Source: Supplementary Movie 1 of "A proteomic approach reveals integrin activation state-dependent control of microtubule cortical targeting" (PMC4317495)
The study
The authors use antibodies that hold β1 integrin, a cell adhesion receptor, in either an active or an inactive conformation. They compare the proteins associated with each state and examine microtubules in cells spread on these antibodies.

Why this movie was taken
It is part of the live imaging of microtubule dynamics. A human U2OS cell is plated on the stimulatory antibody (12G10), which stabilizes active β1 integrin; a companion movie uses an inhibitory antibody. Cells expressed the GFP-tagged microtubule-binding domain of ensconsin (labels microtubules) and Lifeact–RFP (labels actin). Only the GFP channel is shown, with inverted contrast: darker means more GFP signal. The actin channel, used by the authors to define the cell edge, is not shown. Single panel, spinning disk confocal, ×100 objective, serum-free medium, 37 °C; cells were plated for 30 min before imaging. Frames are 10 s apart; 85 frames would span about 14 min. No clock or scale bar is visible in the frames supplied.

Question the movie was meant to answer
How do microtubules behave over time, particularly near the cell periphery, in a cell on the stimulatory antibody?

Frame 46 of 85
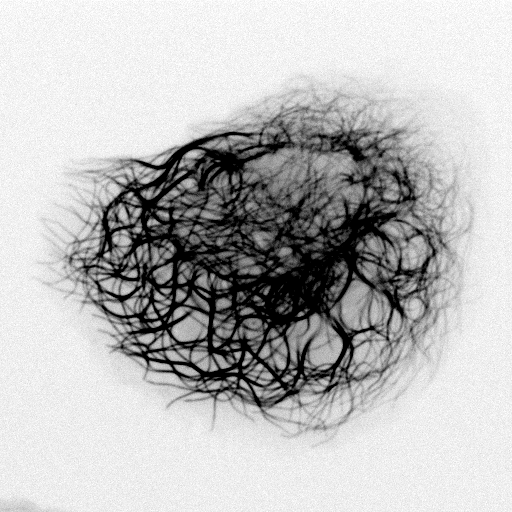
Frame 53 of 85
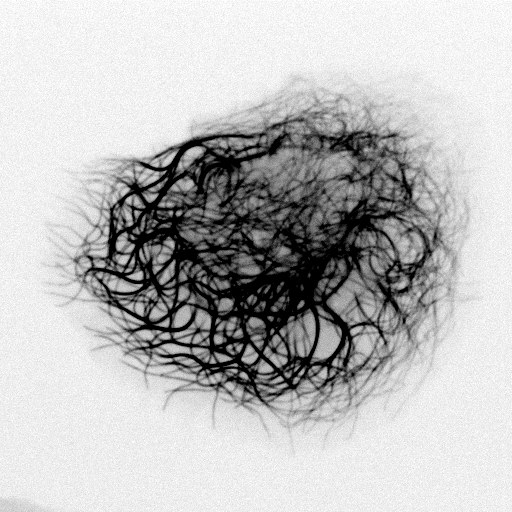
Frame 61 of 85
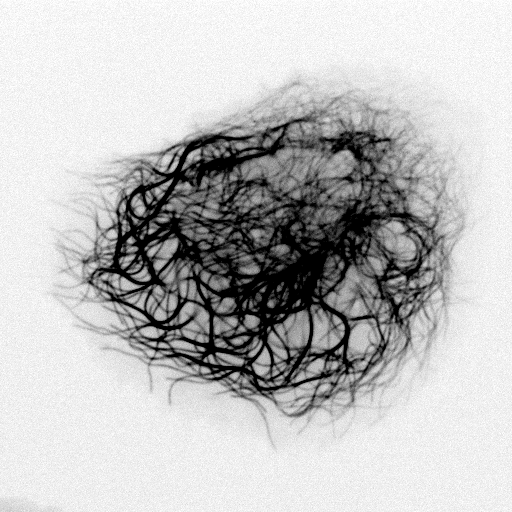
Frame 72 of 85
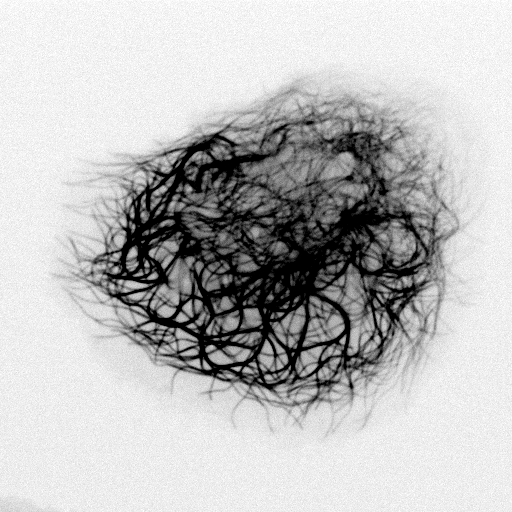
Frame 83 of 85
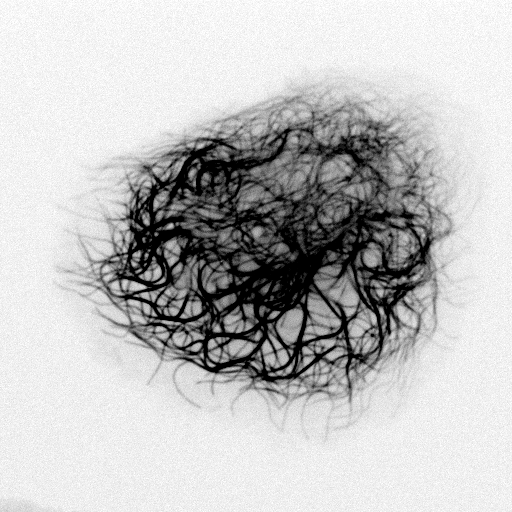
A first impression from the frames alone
A single microtubule end appears to hold its place for minutes, then resumes growth, while bundles behind it flow inward. Seen: a hooked end at nearly the same position along the margin can be matched in the sampled frames from about frame 51 to 85 (over 5 min), keeping its curve, sliding inward only slightly and lengthening along the margin after about frame 74. A neighbouring end holds its place from about frame 44 to 63. Bundles behind them move inward over the same time. Inference: either growth closely matches drag for minutes, or the end is held by cortical or adhesion-linked complexes and later released. Dynamic microtubule ends commonly switch state over seconds to tens of seconds, so such a long hold followed by growth is the feature most relevant to capture on active integrin. Caveat: a replacement end growing along the same path would look the same.

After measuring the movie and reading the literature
Microtubule tip near cell edge jitters, not held
One microtubule end that seems to stay put for minutes near the cell edge is shown by frame-by-frame tracking to shrink back and regrow there while neighbouring filaments are swept inward, which is the kind of behaviour the authors already measured.

What cannot be tested comes first. Only microtubules are shown, so whether this end was tethered, and by what, is unknown. It is one end in one cell.

The reader saw a hooked end at the lower-left margin hold its place for over five minutes while bundles behind it flowed inward, then resume growth. The end is real and was tracked in 40 frames. The continuous hold is not: of two ends measured, neither held for minutes and then grew.

The hooked tip retreats about 2.2 µm in 10 s at frame 54, regrows, stays nearly still for only 60-70 s (frames 61-67), retreats about 1.35 µm at frame 69 and slightly at 72, and recovers. I tested whether the tip merely faded. Beyond the new end, contrast falls to the level of blank background, while the nearer leg stays visible and regional sharpness does not dip at 54 or 69. These are therefore most simply shortening events. At frames 54-57 two ends lie close together, so replacement there remains possible.

Nearby single filaments and the hook top move inward at 0.96-1.42 px per frame, against 0.56 for the tip. On that reference the end added 2.3-4.0 µm net between frames 46 and 74. Noisier bundle-front measurements (0.43-0.60) would make the difference vanish, so net growth is inferred.

From frame 75 the tip turns and grows roughly along the margin, at up to about 5 µm/min. "Resumes" misleads, since growth near 3 µm/min had already occurred in frames 54-60. By the faint GFP veil the tip was 2.0-2.2 µm inside the edge at the turn, so border contact is not shown. It lay within 2 µm in 30 of 40 frames, with a longest run of 13 frames. The right-hand neighbour stayed put for about 130 s, then vanished.

The simplest account is edge-confined dynamic instability with rescue. A continuous clamp is unlikely; a weak repeated tether is not excluded. Ends also linger in the inhibitory movie. My automatic comparison even ran opposite to the paper, but its tracks are fragmented and unverified.

The source already plots this behaviour: fluctuating tip-to-edge distances over minutes and residence times (Fig. 6b,c). Simulations show single ends staying near the boundary with brief excursions, and slow cortically tethered growth is known at HeLa margins. What is left as new is one filament's flow-corrected history, which is of low interest.

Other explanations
1. Continuous clamp by a cortical or adhesion-linked complex, then release: about 4%. For: 60-70 s nearly still (frames 61-67). Against: signal beyond the new end vanishes at frames 54 and 69.

2. Weak, repeated tether near one spot: about 7%. Not excluded; even a held end must grow if its lattice flows inward. No marker tests it.

3. Replacement by another microtubule at frames 54-57: about 15% for that interval, compatible with the best explanation. For: two ends 6-8 px apart. Against: the short leg is continuous with the earlier hook and regrows over several frames.

4. Tip and lattice moving inward together with no relative growth: about 2% for frames 46-74. Against: 0.56 versus 0.96-1.42 px/frame.

5. Tip lost from focus or below threshold rather than shortened: about 5%. Tested: contrast falls to blank level only beyond the new end and regional sharpness does not dip at 54 or 69. A local tilt of the tip out of the focal plane remains possible.

6. Stage drift: under 2%.

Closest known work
Nearest: PMC4317495 (source, opened): same cell, same class of behaviour, Fig. 6b,c. Left as new: only a flow-corrected, frame-by-frame history of one end, n=1.

PMC5962052 (Cassimeris 2018, opened at passages): a simulated single end spends most time near the boundary, with short excursions and frequent rescue. Differs: no inward flow, no bending at the margin.

PMC4995097 (Bouchet 2016, opened at passages): at the HeLa margin ends are tethered to the cortex with persistent slow growth; perturbing KANK1-talin makes growth faster and more parallel to the margin. Differs: EB3 comets, perturbations, no single-end flow balance.

PMC6035287 (CLASP TOG domain, opened at passages): CLASPs suppress barrier-induced catastrophes; it cites Mimori-Kiyosue 2005 for rescues at leading edges. Differs: mainly in vitro.

Classic papers on microtubule retrograde flow and cortical CLASP were not retrieved; a lead from memory only.

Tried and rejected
Frame differences wrapped in uint8 and were discarded. Bundle-front columns were noisy (-0.43 to -0.60 px/frame, slower than the single filaments) and were replaced by tracked filaments; using those slower values, flow would be close to the tip drift, so the net-growth estimate depends on the choice of reference. The first tip tracer failed at frames 54-56 and after 75 and was rewritten. The automatic endpoint comparison gave longer tracks on the inhibitory antibody (32% versus 8% of near-edge tracks at 120 s or longer), opposite to Fig. 6c; not accepted as a test because it fragments tracks in the crowded stimulatory margin, but it is a result against a stimulatory-only effect. The left-neighbour trace was contaminated. Frames 60-68 rates hang on frame 60, so frames 61-67 are described. My earlier wording that the tip meets the border and is deflected was dropped after the edge check.

